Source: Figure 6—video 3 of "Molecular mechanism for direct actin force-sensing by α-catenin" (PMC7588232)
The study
The authors use purified proteins, without cells, to ask whether force on actin filaments affects binding by the actin-binding domains (ABDs) of the adhesion proteins α-catenin and vinculin.

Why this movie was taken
It tests an engineered ABD, Vinc ABD-NCSwapΔC: the vinculin helical bundle with the flexible N- and C-terminal segments of human αE-catenin, lacking αE-catenin's last 35 residues (872–906). Filaments lie on glass carrying randomly anchored myosin V (plus-end directed) and myosin VI (minus-end directed). Left: rhodamine-labelled actin. Right: the ABD, Halo-tagged and labelled with JF-646, at 2 µM in solution, so free protein adds background. Top: no ATP, motors in rigor. Bottom: 100 µM ATP, motors can work; filmed second, in the same chamber. Two-colour TIRF in grey, one image every 2 s; first 100 s shown, clock printed. Scale bar 20 µm.

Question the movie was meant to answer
How are the actin filaments and the ABD signal arranged over time without and with ATP, and does the ABD signal on actin differ between the two conditions?

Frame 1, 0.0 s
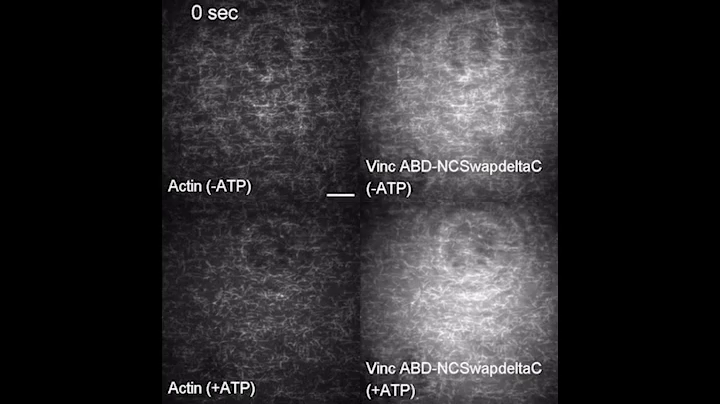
This is a minimal adhesion-to-cytoskeleton linkage rebuilt from purified parts: actin filaments, two motors, and an ABD that joins vinculin's helical bundle to αE-catenin's flexible ends, without the last 35 αE-catenin residues. Without ATP, myosins V and VI should hold actin in rigor, as anchors that do no work. With ATP they step toward opposite ends, so a filament gripped by both can be pulled in tension, bent or slid. The test is whether this load changes how much ABD the filament holds. In cells, αE-catenin and vinculin bind actin in contractile adhesions, where such sensitivity would matter.

At the start, a dense mat of short filaments covers the glass in both conditions. The ABD traces the same filaments as actin above a haze of free protein, so the chimera binds actin even where the motors are locked. With ATP the actin filaments stand out about a fifth less and look somewhat sparser; motors may already have released some, but one frame cannot show movement. The central ABD haze is brighter with ATP, so filament-bound signal must be judged against local background. Judged that way, ABD per actin is only about 10% higher with ATP, a gap small enough for uneven illumination or bleached actin dye to contribute.

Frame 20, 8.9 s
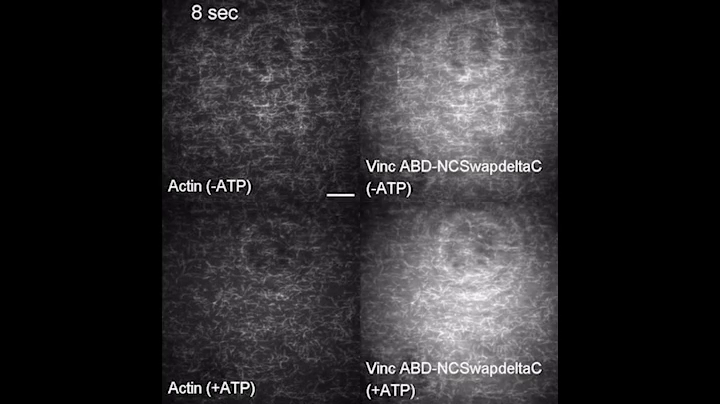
With ATP, the motors appear to rework the filaments only locally over these eight seconds. Several short filament pieces vanish or shift, in actin and ABD together: just beside the compact bright actin cluster near the middle of the field, one piece disappears between 4 and 6 s on the printed clock. The cluster itself and the larger pattern of dense and sparse areas stay in place. Without ATP no comparable change occurs, as expected of rigor attachments, so the losses probably come from motors letting go or pulling once ATP is present.

No filament glides. On actin, scaffolds with two myosin V moved at about 270 nm/s, and one myosin V against one myosin VI still moved at about 160 or 70 nm/s, depending on direction (PMC4377546). Opposition in small teams therefore slows movement rather than stopping it, and the standstill here probably needs many attachments per filament as well. Such a stalemate could load filaments, though tension is not seen directly.

The ABD stays on the filaments that remain and leaves with the pieces that go, without a progressive gain or loss per actin in either condition.

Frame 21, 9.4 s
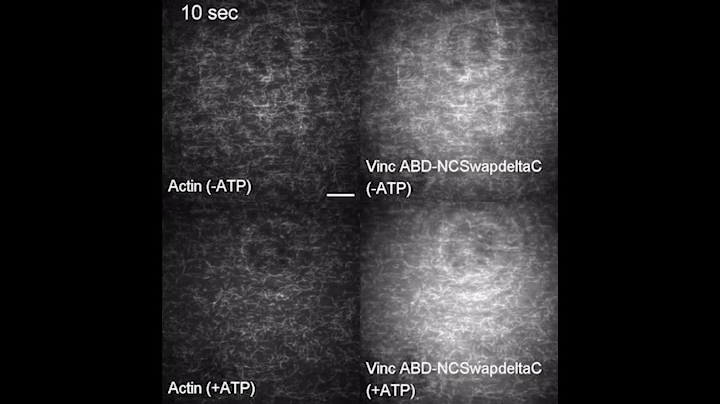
The mat with ATP remains held in place over this single imaging step, from 8 to 10 s on the printed clock, but it is not wholly inert. A short curved filament near the branched cluster at the edge of the dense band loses its ABD signal while its actin is still visible, and a neighbouring piece fades in both channels. If the two channels are recorded one after the other, which is likely, the first filament may be letting go of the surface between the two exposures, rather than shedding ABD and staying put. Filaments without ATP are unchanged, as rigor attachment predicts.

The rest of the curved filaments and dense patches keep their places. This says little about stepping: even an unopposed filament would move less than about 1 µm in 2 s, and opposed myosins could pull with almost no displacement, so stillness does not mean absence of load.

The ABD pattern on the remaining actin is steady in both conditions. That fits binding near steady state, probably with molecules exchanging with the soluble pool, though this movie cannot show exchange.

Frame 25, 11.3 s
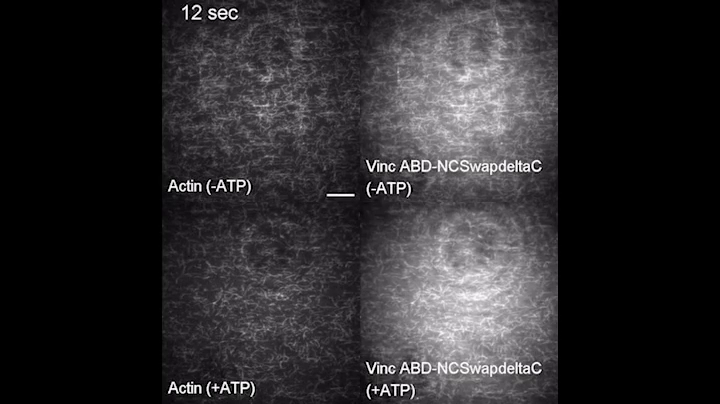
Another short filament comes off the mat with ATP between 10 and 12 s on the printed clock: the curved one near the branched cluster, whose ABD had already gone, now loses its actin too. Actin and ABD disappearing from the same place within one image points to the filament leaving the surface, because bleaching would not remove both dyes together. A second short piece in the dense band fades in both channels. Neighbouring curved filaments keep their paths, so each loss stays local. Without ATP, the rigor-held filaments do not visibly change.

Myosin heads binding ATP release actin, so weakly held filaments can detach when enough heads let go at once. That is the likely cause, though pulling by the motors could help.

The ABD still follows the filaments that remain in both conditions, with no stepwise recruitment. Because ATP was presumably added before filming began, this movie may show motors already in a steady state rather than the onset of force. A flat ABD signal over time therefore neither supports nor excludes force sensitivity; the comparison of ABD per actin between conditions is what matters.

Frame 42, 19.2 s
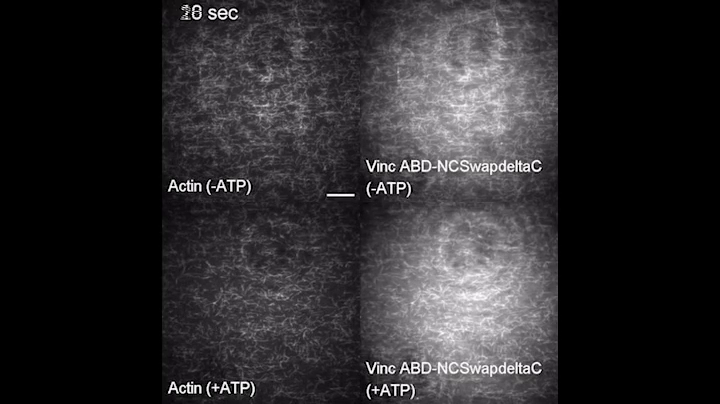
With ATP, the filaments stay trapped in the mat rather than gliding, while a few are lost from it. From 12 s to the changeover from 18 to 20 s on the printed clock, the clearest event is a short diagonal filament, a few micrometres long, that vanishes between about 14 and 18 s. Its ABD and its actin go within one image of each other, so the filament itself has left or been pulled out of the thin illuminated layer, carrying its ABD. Nothing comparable happens in rigor. Most other curved filaments keep their positions, although unopposed gliding at a few hundred nanometres per second would carry a filament about 2 µm.

This fits motors that cycle with ATP and occasionally let go, while enough attachments remain to hold most filaments. Balanced pulling by myosins V and VI, probably with help from crowding, could keep the rest in place.

The compact actin cluster near the middle looks slightly dimmer over several images, but its ABD does not change, so it is not clearly coming apart. Overall ABD signal on actin stays level in both conditions: losing filaments brings no visible further recruitment to those that stay.

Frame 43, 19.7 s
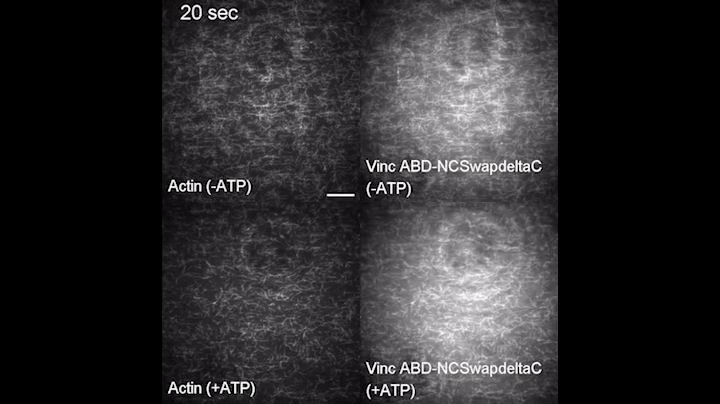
The mat with ATP stays largely held in place here, with small local changes. The previous frame blended the 18 s and 20 s images, so this pair covers at most one 2 s camera step and small differences in sharpness are not motor events. One filament in the branched cluster at the edge of the dense band nevertheless loses about half its actin contrast between 18 and 20 s, with a weaker fall in its ABD, while its neighbours keep their brightness; it has probably shifted or lifted slightly. The rigor-held mat shows no such change.

The compact actin cluster near the middle of the ATP field is as bright again as it was at 12 s, so its dimming before this was fluctuation in focus or intensity rather than filaments being pulled apart.

ABD signal on actin is level in both conditions, with no new recruitment. Opposed motors could still be loading the many filaments that do not move, but this interval cannot show that.

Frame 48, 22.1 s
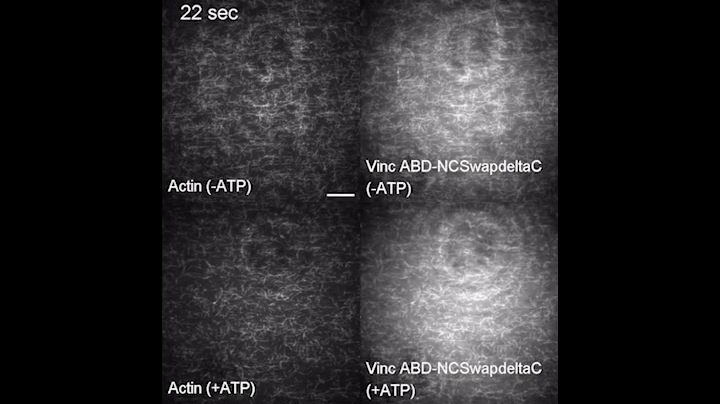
Most filaments with ATP again stay held in the mat between 20 and 22 s on the printed clock. The filament in the branched cluster that had faded partly regains its signal, most clearly in the ABD, as if it had lifted from the surface or swung sideways and settled back rather than detached. A loosely held filament moving about its attachments, by thermal motion or by motor pulls, would look like this. The rigor-held filaments do not visibly move.

A similar ring sits in the same place in the field without ATP, so it is probably an illumination pattern and does not show that motors cleared actin there. The ABD-bright segment inside it holds steady.

The ABD neither accumulates on nor leaves the remaining filaments in either condition. Vinculin's tail can bundle actin in other assays (PMC12180986), but no new bundles form here, so the filaments remain a mesh.

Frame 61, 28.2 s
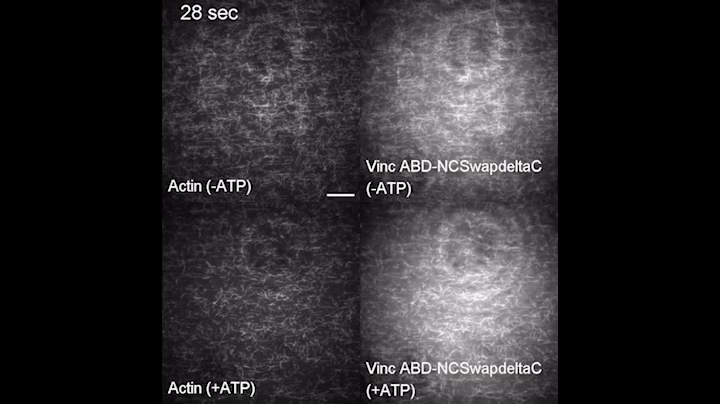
The filaments with ATP remain caught in the mat between 22 and 28 s on the printed clock, with only a few small pieces weakening in both channels and none doing so in rigor. Curved filaments in the dense band keep their paths, although unopposed motors moving at a few hundred nanometres per second could have carried them 1–2 µm. Myosin VI may contribute to this holding: rearward load favours its ADP-bound state, which is thought to turn it from a stepping motor into a tether (PMC5762158), so myosin V could pull against it with little sliding.

Opposition is not the only explanation. In this study's companion movie with myosin V alone and α-catenin's ABD, filaments with ATP also lose pieces without gliding, so dense anchoring by one kind of motor can hold a mat too.

The short ABD-bright segment in the ring-shaped area is steady, and the central actin cluster only fluctuates. ABD signal stays level on filaments in both conditions, giving no sign of binding that builds up or decays as the motors have more time to act.

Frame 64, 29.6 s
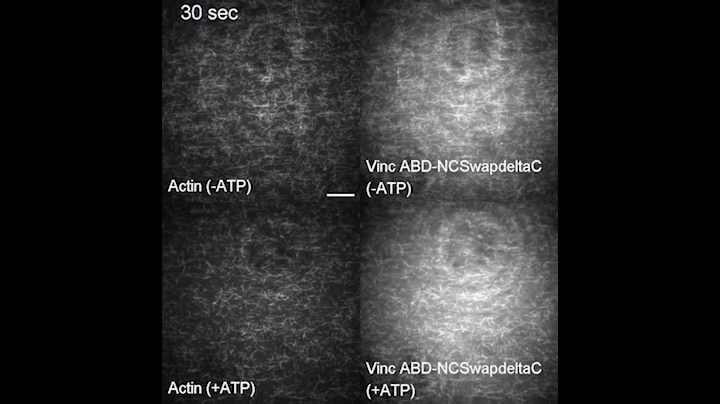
Most filaments with ATP stay anchored over this single camera step, 28 to 30 s on the printed clock, and the ABD stays on them. At a few places a short stretch of filament weakens: one near the branched cluster loses about half its actin contrast in this step, with a smaller fall in its ABD. No spot in the rigor field changes as much in both channels. The changes with ATP therefore exceed the flicker that a motor-locked mat shows, and probably reflect filaments loosening from motors that bind ATP and release.

The movements are small and scattered, and the dense band keeps its layout. That leaves room both for opposed motors pulling nearly in balance and for filaments held by many motors of which only some let go at a time.

ABD signal on actin neither rises nor falls in either condition. If opposed motors are loading these filaments, the chimera's binding has probably already settled to that load; if little load is present, a flat signal is equally expected.

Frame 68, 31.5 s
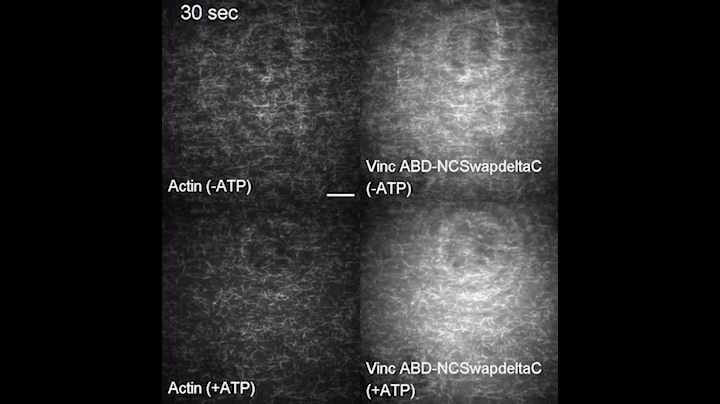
The system gives no new information here, because the printed clock stays at 30 s: the same camera image is being held, and the filaments and ABD show the same arrangement in both conditions. This stillness therefore cannot be counted as further evidence that opposed motors are holding the actin, or that ABD binding has reached steady state.

The held image does restate the comparison that matters. With ATP, the filaments are dimmer and look sparser in the actin channel than in rigor, yet the ABD channel is at least as bright over the central filaments. Part of that is haze: once local background is set aside, filaments with ATP carry only about 10% more ABD per actin. A slight effect of motor load would produce that, but so would actin dye bleached before this second recording, or a difference in illumination. The chimera clearly binds rigor-held actin nearly as well, so motor stepping is not required for binding.

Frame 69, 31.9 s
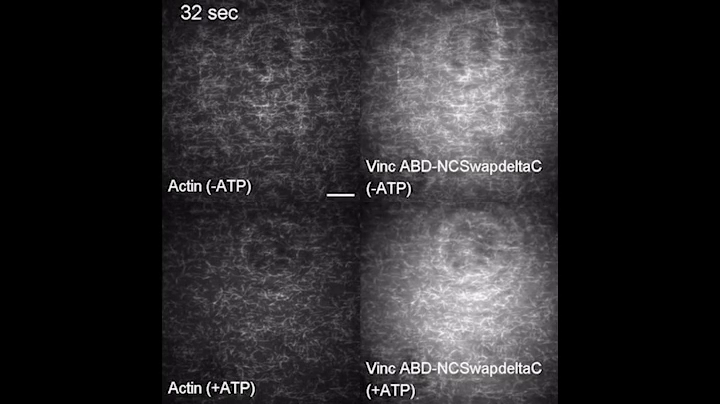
The mat with ATP stays in place as a whole over this one camera step, 30 to 32 s on the printed clock, while a few short segments weaken or vanish from actin and ABD together. The clearest loses more than half its signal in both channels at once, as expected of a filament coming off the surface. The rigor-held filaments show no such loss.

The ABD per actin on the remaining filaments is level in both conditions, so the construct gives no sign of switching between weakly and strongly bound states as time passes. The design suggests why that matters: if αE-catenin's last 35 residues are what makes binding depend on force, a chimera lacking them should bind rigor-held actin readily and gain little from motor activity. Clear decoration without ATP, and only about 10% more ABD per actin with it, fit that idea. In another group's solution assays, however, removing residues 873–906 from αE-catenin's own ABD slightly weakened actin binding (PMC7588230), so these residues are not simply a brake. The movie also lacks the matching chimera that keeps them.

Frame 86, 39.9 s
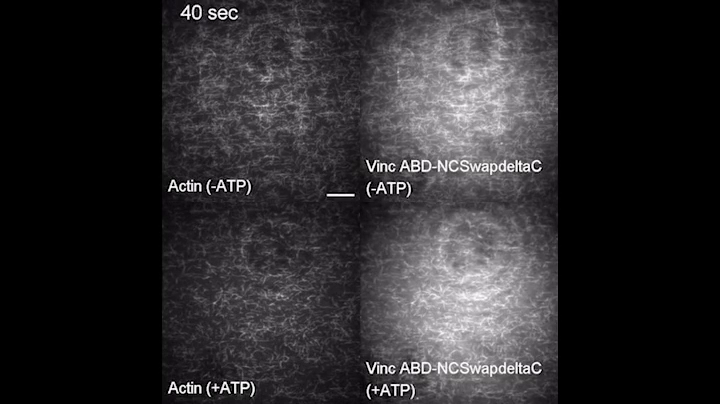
The filaments with ATP do not glide over these eight seconds, 32 to 40 s on the printed clock, and still carry the ABD. Free gliding at a few hundred nanometres per second would move actin about 2 µm, a tenth of the scale bar, yet the curved filaments in the dense band keep their positions. A few are less firmly held: a curved filament along the ring-shaped area brightens in both channels between about 34 and 40 s, as if it settled closer to the glass, and a short filament in the dense band begins to fade from both near 40 s. The rigor-held mat shows nothing like it.

No filament recoils over a long distance, as might be expected if strong tension were repeatedly building and releasing. The motors may be pulling in near balance, or letting go one at a time while others hold.

ABD signal on actin stays level in both conditions, so the chimera shows no slow accumulation on filaments exposed to working motors. The short ABD-bright segment inside the ring is also steady.

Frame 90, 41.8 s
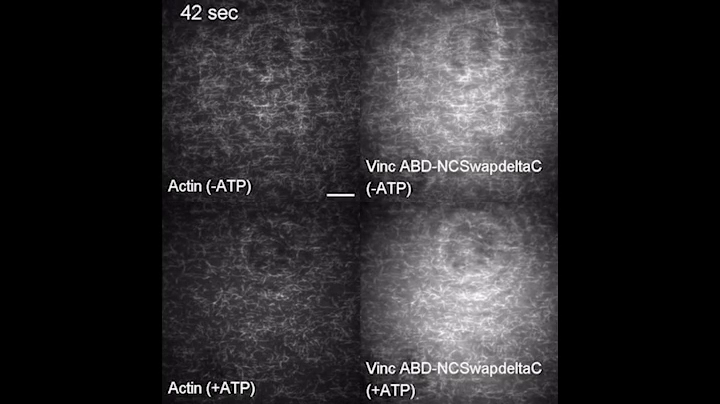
Small local changes continue with ATP over this one camera step, 40 to 42 s on the printed clock. The short filament in the dense band that had begun to fade weakens further in both channels, and the curved filament along the ring loses the actin signal it had gained, while its ABD falls less. The second change suggests a loosely held filament moving in and out of the thin illuminated layer. Changes in the rigor field are clearly smaller and do not match between the two channels, as expected of noise where motors cannot step. The rest of the ATP mat stays in place.

The rigor field does show that the ABD reports actin itself: the bright cluster below the ring-shaped area and the short bright segment beneath it appear in both channels. The chimera therefore decorates actin without motor work, roughly in proportion to local filament density. With ATP the same relation holds, with only slightly more ABD per actin.

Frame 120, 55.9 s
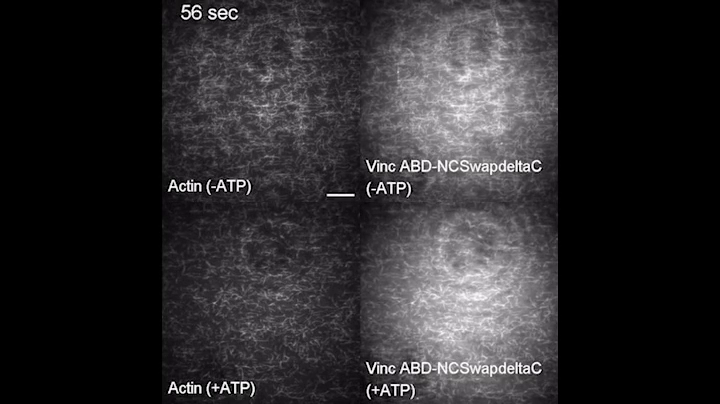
Most filaments with ATP remain anchored from 42 to 56 s on the printed clock and stay decorated by the ABD, but several are visibly reworked. An S-bent filament about 20 µm from the central actin cluster changes its bend between 46 and 56 s while both of its ends stay put; actin and ABD show the same new shape. Elsewhere, short pieces disappear from both channels, one of them between 50 and 52 s. A filament that flexes between fixed ends is probably being pulled or released by motors partway along, although slack plus thermal motion could contribute. The rigor-held mat shows no such events.

This is also the strictest test so far for gliding: at a few hundred nanometres per second actin would move roughly 3–5 µm, yet nearly all of the mat shifts by less than about 0.7 µm. Sustained directional transport is therefore excluded for most filaments.

The ABD moves with its filament and otherwise stays level in both conditions. If removing αE-catenin's last 35 residues gives tight binding, 2 µM ABD may already fill many sites on rigor-held actin, leaving little room for force to add more. That is a guess: the movie gives no measure of site occupancy.

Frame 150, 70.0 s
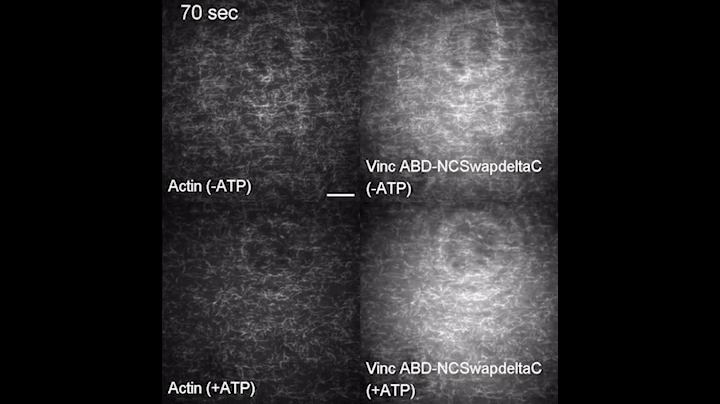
The filaments with ATP do not glide from 56 to 70 s on the printed clock, but single filaments keep changing. A hooked filament changes its curve between 60 and 62 s, in actin and ABD alike, and a bright spot where filaments meet loses about half its signal in both channels around 68 to 70 s, probably as one of those filaments came off. The rigor-held mat shows none of this.

Myosin VI is usually slower than myosin V in other assays, about 130 against 270 nm/s on actin (PMC4377546), so a filament it dominated might move only 1–2 µm in 14 s. That too would be noticeable, and nearly all of the mat moves less than about 0.7 µm.

The ATP level may favour holding. Forward stepping of myosin VI depends on ATP concentration (PMC3601099), so at 100 µM its heads may spend longer strongly bound to actin, resisting myosin V. That remains a guess.

The ABD on remaining filaments shows no progressive gain or loss in either condition. Exchange with the soluble pool could help keep the signal level by replacing bleached molecules, but little bleaching would do the same.

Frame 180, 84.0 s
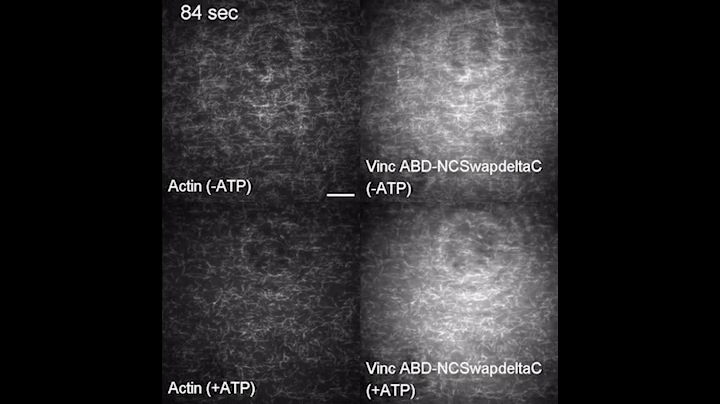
The mat with ATP keeps its layout from 70 to 84 s on the printed clock while pieces continue to leave it and an occasional one arrives. A short filament in the dense band fades from both channels between about 78 and 82 s, and by 84 s a new short segment is appearing close to where a diagonal filament was lost at about 16 s. The new segment carries ABD as soon as it is seen. It may be a filament settling back onto motors, or a loose end swinging in from nearby. The rigor-held mat is still.

The band has kept its overall layout since at least 42 s, so even about 100 nm/s would have carried filaments some 4 µm, enough to disrupt it. Sustained gliding in either direction is excluded for most filaments. Balanced pulling or dense anchoring with occasional release remain possible; wholly idle motors fit poorly, because a motor-locked mat does not lose filaments like this.

ABD signal on actin stays level in both conditions. The arrival of ABD with the segment shows it binding or already bound to that filament, not recruitment to actin that was already there.

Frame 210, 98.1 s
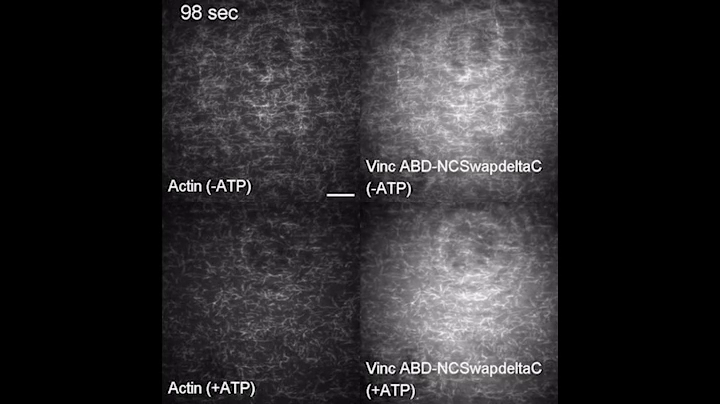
The mat with ATP ends the recording still largely anchored and still carrying the ABD. From 84 to 98 s on the printed clock the dense band and the segment inside the ring keep their places, but the branched cluster is still active: one of its filaments regains signal abruptly between 90 and 92 s, in actin and ABD together, and the short segment that appeared near 84 s brightens and stays. The rigor-held mat remains still.

Over the whole recording, disappearances with ATP outnumber appearances by about five to one. The sparser look of this mat at the start could have the same origin: filaments gripped weakly may have detached when ATP released motor heads, before filming, leaving the firmly held ones. That link is a guess.

ABD crosslinks are an unlikely anchor, because in other work vinculin's C-terminal segment is needed for bundling, and this chimera has it replaced.

The ABD on remaining actin stays level in both conditions, so nearly 100 s brought no visible recruitment. The chimera clearly binds actin without motor work, and with ATP it adds only a little per actin.

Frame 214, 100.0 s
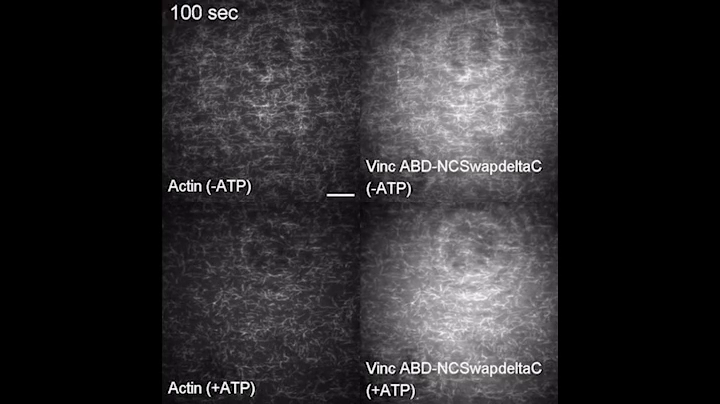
The filaments and the ABD did not visibly change in either condition over this last camera step, 98 to 100 s on the printed clock. With ATP, the curved filaments of the dense band, the branched cluster at its edge and the filaments along the ring stay where they were and still carry the ABD. One 2 s step adds little about motor activity, since even myosin V gliding would cover less than about 1 µm.

Over the whole recording, the chimera coats actin locked in rigor and actin exposed to ATP, and on neither does its signal per actin change much. With ATP, filaments were shed and flexed here and there while the mat as a whole stayed put; in rigor they were not. The motors or their attachments were therefore responding to ATP, yet filaments with ATP carry only about 15% more ABD per actin. That fits a domain that binds actin without needing pulling, as expected if αE-catenin's last 35 residues confer the force dependence. It does not prove this: load on the filaments was never seen directly, and bleached actin dye or uneven illumination could account for so small a gap.

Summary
Actin filaments are held on glass by myosins V and VI. Without ATP the motors should lock in rigor; with ATP they can step toward opposite filament ends and pull, bend or slide actin. At 0 s the ABD already traces filaments in both conditions, so this chimera of vinculin's bundle and αE-catenin's ends binds actin without motor work. The rigor mat then stays still through 100 s. With ATP the dense band and most curved filaments also keep their places, with no gliding or bundling, but the mat is not inert. About 80 short filament pieces change in actin and ABD together, roughly five vanishing for each one that appears, against none of that size in rigor: a diagonal filament leaves at about 14–18 s, an S-bent filament flexes at 46–56 s, and a new segment appears from about 84 s. These losses fit motor heads binding ATP and letting go, probably with some pulling. The ABD travels with its filament and neither builds up nor drains away per actin. Tension was never seen directly.

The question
Yes, within the limits of one movie. The arrangement is a dense, static mat without ATP and a dimmer, apparently sparser one with ATP that holds its layout while shedding and flexing single filaments; the ABD lies along the filaments in both from 0 to 100 s. Judged against local background, filaments with ATP carry about 14% more ABD per actin. The same comparison in the study's companion movies gives about 2.6-fold more for wild-type α-catenin ABD, 1.6-fold for the matching chimera that keeps the last 35 residues, and no difference for wild-type vinculin ABD or α-catenin ABD lacking its last residues. Strong force-activated binding is therefore absent here, which fits loss of those residues removing the need for force. The small remaining gap could be real, or could come from actin dye bleached before the second recording or from uneven illumination.

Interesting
1. Filaments with ATP are shed and flexed locally but do not glide. Confidence is high for both, low for the cause. Myosin VI may tether filaments against myosin V, but in the companion movie with myosin V alone they do not glide either, so dense anchoring may be enough. Varied motor density and ratios and ATP titration, with filament tracking, would test this.

2. The mat with ATP is dimmer and looks sparser at 0 s. Shedding like that seen during the movie, before filming, could explain it; so could bleaching, or another field, since the two mats share no recognisable filaments. Confidence is high for dimmer, moderate for sparser, low for the cause. Filming one field through ATP addition, with a buffer-only control, would test it.

3. Central ABD haze starts nearly a fifth brighter with ATP although actin is dimmer, and the difference shrinks as haze rises slightly in rigor and falls slightly with ATP. ABD on glass, filaments too dense to resolve, or illumination could contribute. Confidence is high for the haze, low for the cause. Actin-free chambers, reversed filming order and washout of free ABD would separate these.

